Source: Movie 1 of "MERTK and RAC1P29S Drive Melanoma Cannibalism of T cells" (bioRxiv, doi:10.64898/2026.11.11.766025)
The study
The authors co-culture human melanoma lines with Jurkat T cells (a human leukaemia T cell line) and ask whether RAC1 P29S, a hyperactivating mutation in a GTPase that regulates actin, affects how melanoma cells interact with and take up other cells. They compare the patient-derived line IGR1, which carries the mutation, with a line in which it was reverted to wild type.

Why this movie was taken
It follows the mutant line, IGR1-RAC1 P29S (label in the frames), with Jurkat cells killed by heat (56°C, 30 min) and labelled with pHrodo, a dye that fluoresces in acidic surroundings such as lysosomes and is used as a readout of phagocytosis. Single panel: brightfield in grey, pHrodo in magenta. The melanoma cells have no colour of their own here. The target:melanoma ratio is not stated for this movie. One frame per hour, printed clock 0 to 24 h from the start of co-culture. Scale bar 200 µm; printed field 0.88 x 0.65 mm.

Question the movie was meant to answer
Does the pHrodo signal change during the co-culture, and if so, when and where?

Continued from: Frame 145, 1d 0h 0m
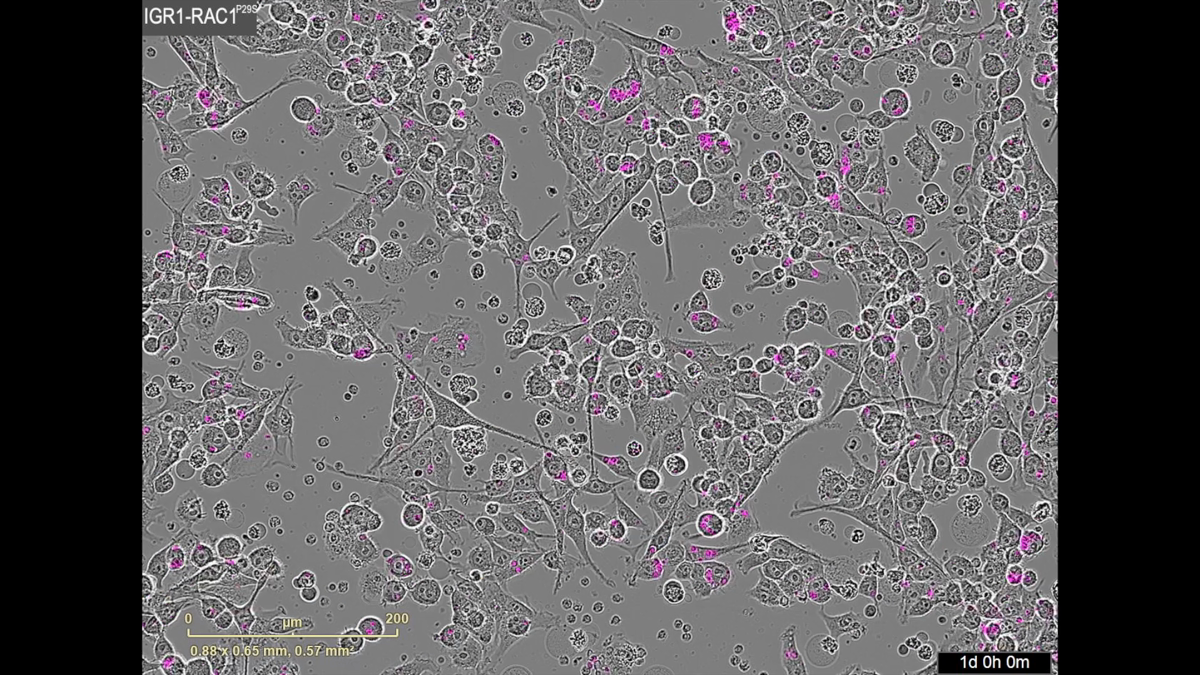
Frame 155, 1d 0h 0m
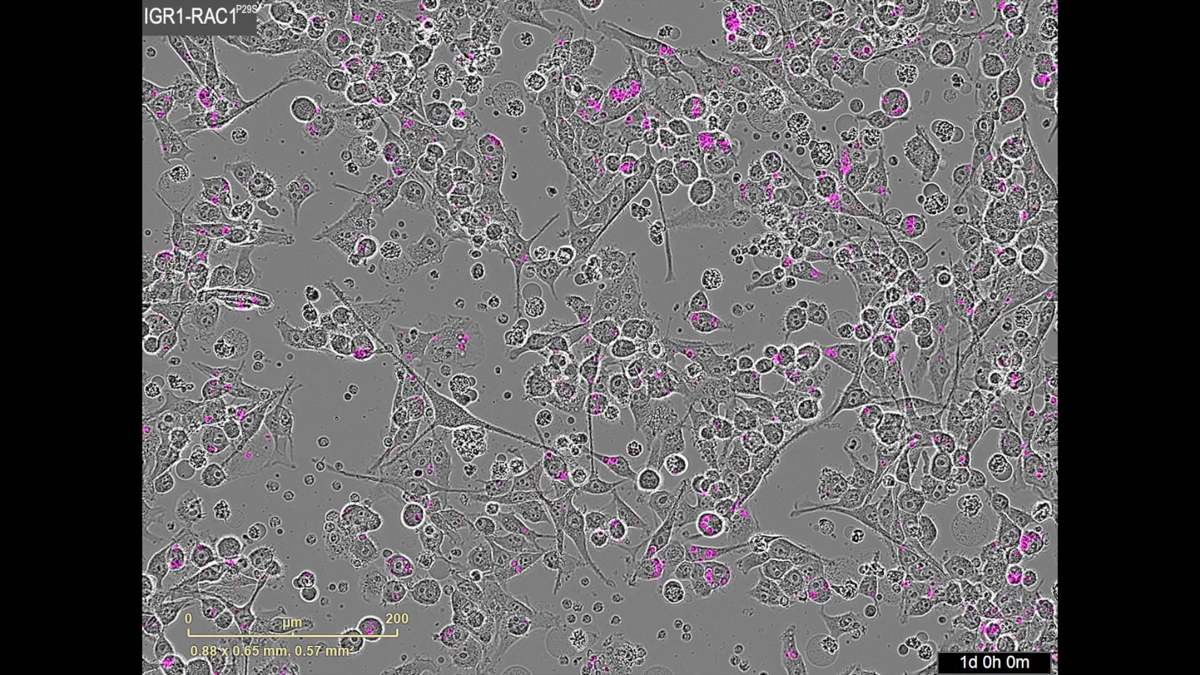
The melanoma cells and their cargo do not change here: the printed clock still reads 24 h, so no biological time has passed. The stillness cannot show whether the fall in pHrodo continues or what becomes of the rounded, loaded cells.

The endpoint does show that acidic cargo is held in different forms. A very flat melanoma cell in the left-central gap carries a small group of positive spots, each only about half a Jurkat cell's width, whereas loaded spheres and dense cells elsewhere hold larger or crowded bodies. The small spots could be prey broken down into lysosomes, or Jurkat fragments taken up already small, so digestion remains possible but unproven. Isolated Jurkat-sized cells are now scarce, under a tenth of their number at 1 h, and those left are pale and dark in pHrodo; many larger granular bodies are also dark and could hold clumped, unacidified prey. The lower signal at the end of the day could therefore reflect exhausted prey together with digestion, loss of acidity or dimming of dye in hosts that are already loaded.

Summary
IGR1-RAC1 P29S melanoma cells probably engulf heat-killed Jurkat cells and acidify them, which switches on pHrodo. In professional phagocytes, Rac-driven actin wraps the prey, then proton pumps acidify the phagosome; the movie shows only the acidification directly. In IGR1 cells, P29S keeps RAC1 persistently GTP-bound (PMC12702776). At 0 h the field is almost dark. About 15 positive spots appear by 1 h and 90 by 3 h, with steep gains to about 8 h across the islands as well as in already loaded cells. The signal levels off at about 11-15 h, then falls by about a third by 24 h, although melanoma cells cover more of the field.

Free dark Jurkat cells run out over the same period: isolated ones fall to about 40% of their 1 h number by 8 h, a fifth by 12 h and under a tenth by 24 h. Prey exhaustion therefore probably helps end the rise, though free targets also thin out beside wild-type cells that show almost no pHrodo.

Loaded cells round up, move and often re-spread with their cargo, which favours internal prey. One packed cluster, bright at 12 h and gathered in a single sphere at 16 h, loses nearly all its signal between 17 and 18 h and stays dark. Many cargo bodies remain discrete, so digestion is unproven.

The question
Yes, the pHrodo signal changes. It rises from near zero at 0 h, is clearly present at 2-3 h, climbs steeply until about 8 h, peaks at 11-15 h and then declines slowly. It lies within or against melanoma cells, unevenly distributed, while free Jurkat cells stay dark: compare 0, 12 and 24 h. Loaded rounded cells at 12, 18 and 22 h give the best evidence that cargo is internal.

The movie answers when and where clearly at hourly, field-wide scale, but only partly shows phagocytosis, because brightfield cannot prove that each body is enclosed. Companion movies with labelled P29S cells show Jurkat cells lying in pockets of the melanoma cell body (Movies 3 and 5). In the companion movie of the wild-type revertant (Movie 2), positive area never reaches 1% of the peak here. That strongly suggests P29S matters, but it is one field, with denser melanoma cells and fewer visible targets, so it does not give uptake per cell.

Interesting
1. Load differs greatly between cells: one cluster holds fifteen or more bodies while neighbours touching prey hold none. This could reflect a phagocytic subpopulation or local supply. The unevenness is clear; its cause is not. Sort high- and low-load cells, re-challenge them with a second-colour target, and compare active Rac and receptor expression.

2. The packed body loses more than 99% of its signal between 17 and 18 h but persists, and signal across the field also fades late. Overloading may kill hosts or disable proton pumps; digestion or dye dimming could add to the wider decline. The loss is certain, host death is not. Image every few minutes with a pH-insensitive target dye, a melanoma membrane marker and a death dye; compare bafilomycin-treated cells, and add fresh targets at 12 h to test whether prey limits uptake.

3. Cargo may pass through division. The best case is at 18-19 h, when a loaded sphere in the lower island is replaced by two smaller ones whose signals, split about 60:40, add up to the original. Weaker cases appear by 16 h and 24 h (nearly all signal in one cell) and 21 h (signal in two). All remain tentative, because neighbours could move in between hourly frames and lines across round cells can be overlying processes. Label histones and membranes, track lineages and measure cargo per daughter.

